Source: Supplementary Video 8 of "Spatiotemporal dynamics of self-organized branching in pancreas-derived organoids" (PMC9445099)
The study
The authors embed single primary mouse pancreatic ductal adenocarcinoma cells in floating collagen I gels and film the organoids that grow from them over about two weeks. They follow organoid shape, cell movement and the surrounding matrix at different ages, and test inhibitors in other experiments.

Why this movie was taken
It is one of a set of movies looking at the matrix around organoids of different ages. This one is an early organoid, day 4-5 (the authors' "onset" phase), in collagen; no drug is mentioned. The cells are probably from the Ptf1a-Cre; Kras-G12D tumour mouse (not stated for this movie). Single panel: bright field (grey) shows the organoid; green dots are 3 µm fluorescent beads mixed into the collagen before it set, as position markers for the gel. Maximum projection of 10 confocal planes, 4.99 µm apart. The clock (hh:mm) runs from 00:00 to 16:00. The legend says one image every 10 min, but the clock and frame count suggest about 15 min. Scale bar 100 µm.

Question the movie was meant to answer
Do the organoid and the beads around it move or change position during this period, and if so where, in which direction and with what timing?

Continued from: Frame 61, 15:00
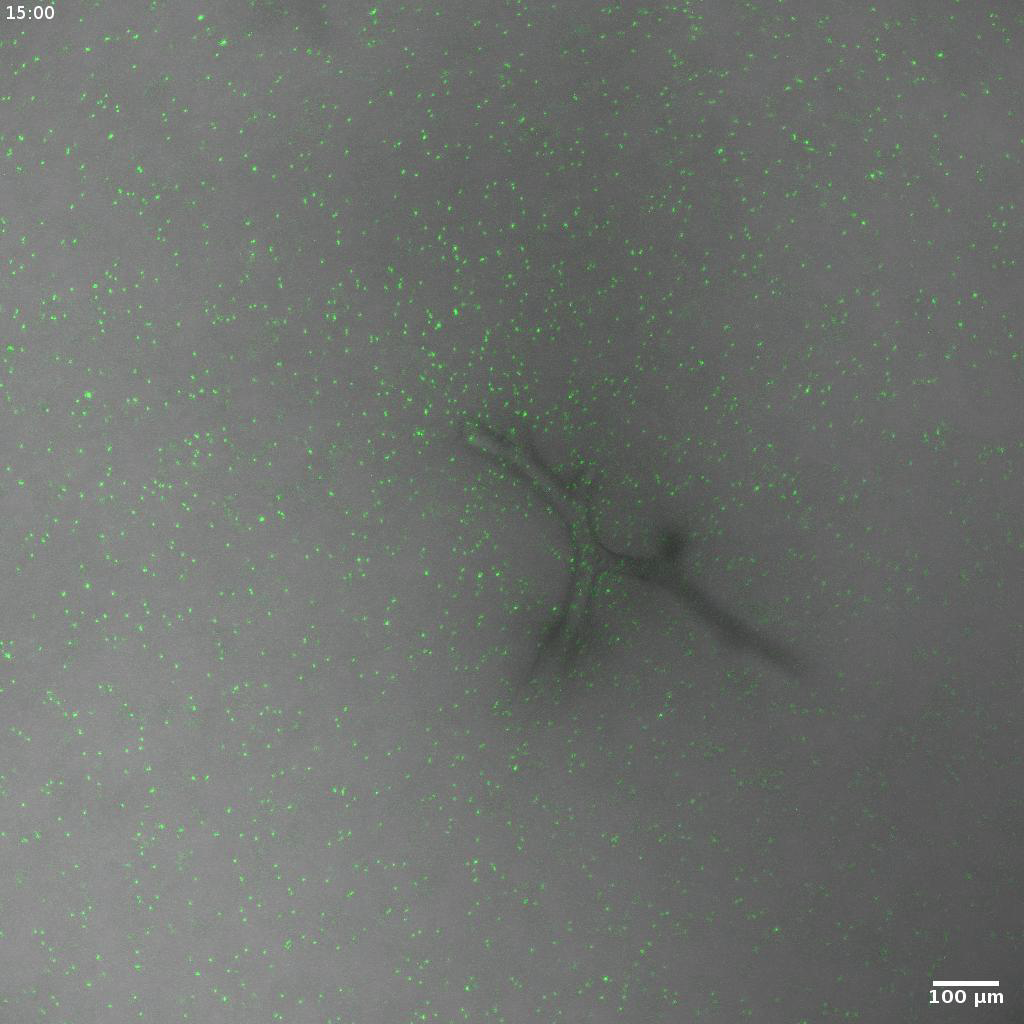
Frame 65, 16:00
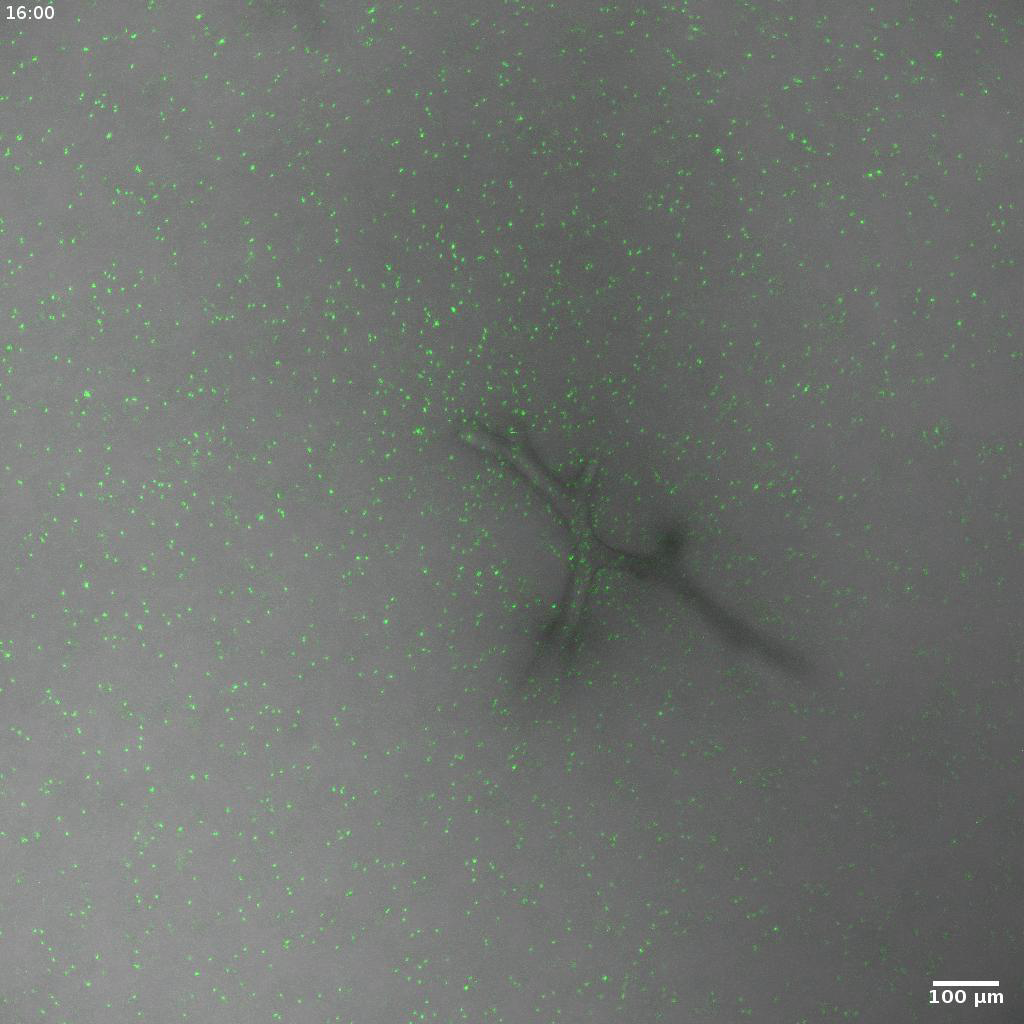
The gel's convergence on the colony has nearly stopped. Over this hour almost all beads, near and far, shift together by only about 2-4 µm upward and toward the chain's side, with those beyond the chain tip moving slightly away from the hub. Near-uniform motion is what drift of the whole gel or stage gives, so any change in cell traction is now too small to separate from it. The pull may have paused, as at 09:00, or tension and collagen resistance may be close to balance.

The arms still appear to reach outward. The right arm's faint end gains roughly 10 µm against the drift, probably as leader cells keep extending. The chain straightens, as a strand under tension would, and its tip reaches slightly farther, though drift accounts for part of that. The short branch becomes a clearer, pointed process about 10-15 µm longer, but sharper focus and its earlier reversals leave true growth unproven.

Across the 16 hours, the colony mostly gathers collagen in bouts, while lasting invasion is best supported in the right arm.

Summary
A branched, invasive tumour-cell colony sits in collagen that converges inward while the colony extends arms into it. Such cells are known to grip fibres through integrins and pull with actomyosin; neither was measured here.

Most of the inflow comes early. A bead beyond the chain arm's tip moves about 40 µm by 01:15, about 70 µm by 04:00 and just over 100 µm by 16:00, so the rate falls from tens of micrometres per hour to about 3-4. The whole field shrinks about 3% in the first 75 minutes. Slower bouts follow, with a lull near 07:00-09:00, a stronger bout at 11:00-13:00 and near-uniform drift in the last hour.

The arms behave differently. The chain arm shortens by roughly a sixth to a quarter by 04:00, about half of which the compaction of its surrounding gel could explain, and then keeps its length. The right arm is first drawn in about 30 µm, then extends roughly 70-90 µm between 04:00 and 16:00, with a pause near 13:00, against inward-moving beads. Changing focus could account for part of either change.

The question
Yes, both organoid and beads move, and this movie answers that partly. Beads to the left and right move inward, those above sink and those below rise, while the lower left barely moves before 04:00. About two-thirds of the displacement on the chain side falls before 04:00. In the first hours gel near the hub compacts about twice as much as distant gel, which favours colony traction added to a broad shrinkage. A day 7-9 organoid filmed in the same study also shrinks by nearly 1% in its first 15 minutes and almost stops within two to three hours, so part of the early motion is probably gel settling. From 04:00 to 16:00, the gap between beads flanking the colony closes by about 10%, against about 5% across the field, but beads 500-700 µm above the colony close in just as much. Later convergence therefore cannot be assigned to this colony alone without a cell-free control, and projection hides depth.

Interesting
1. The chain tip gains no ground toward its leading bead, yet their separation falls from roughly 150 to 60 µm. The cells may hold position while reeling in and compacting matrix. In mammary organoids, collagen likewise moves in hour-scale bouts and mostly ahead of branch tips (PMC8115695). The approach is fairly certain, compaction less so. Collagen reflection imaging with myosin and protease inhibitors would separate pulling from digestion.

2. The right arm's taper appears by 05:00, before the hub and chain shift 9-14 µm toward that arm. The arm may anchor and then pull the colony, linked mechanically through the hub. The earlier shift of the hub, about 30-35 µm toward the chain side, matches its surrounding gel and needs no such pull. Confidence is moderate to low, because tilt matters. Membrane-labelled 3D imaging and laser cutting of one arm would test this.

3. Gel at the lower left deforms little, whereas gel at the upper left, at least as distant, moves tens of micrometres, and the convergence extends far above the colony, where a broad out-of-focus shadow lies. An unseen neighbouring colony, force carried along fibres, or uneven gel shrinkage could produce this. Confidence in the pattern is good, in any cause low. Wider and deeper fields, cell-free gels and bead recoil after actomyosin inhibition would test it.

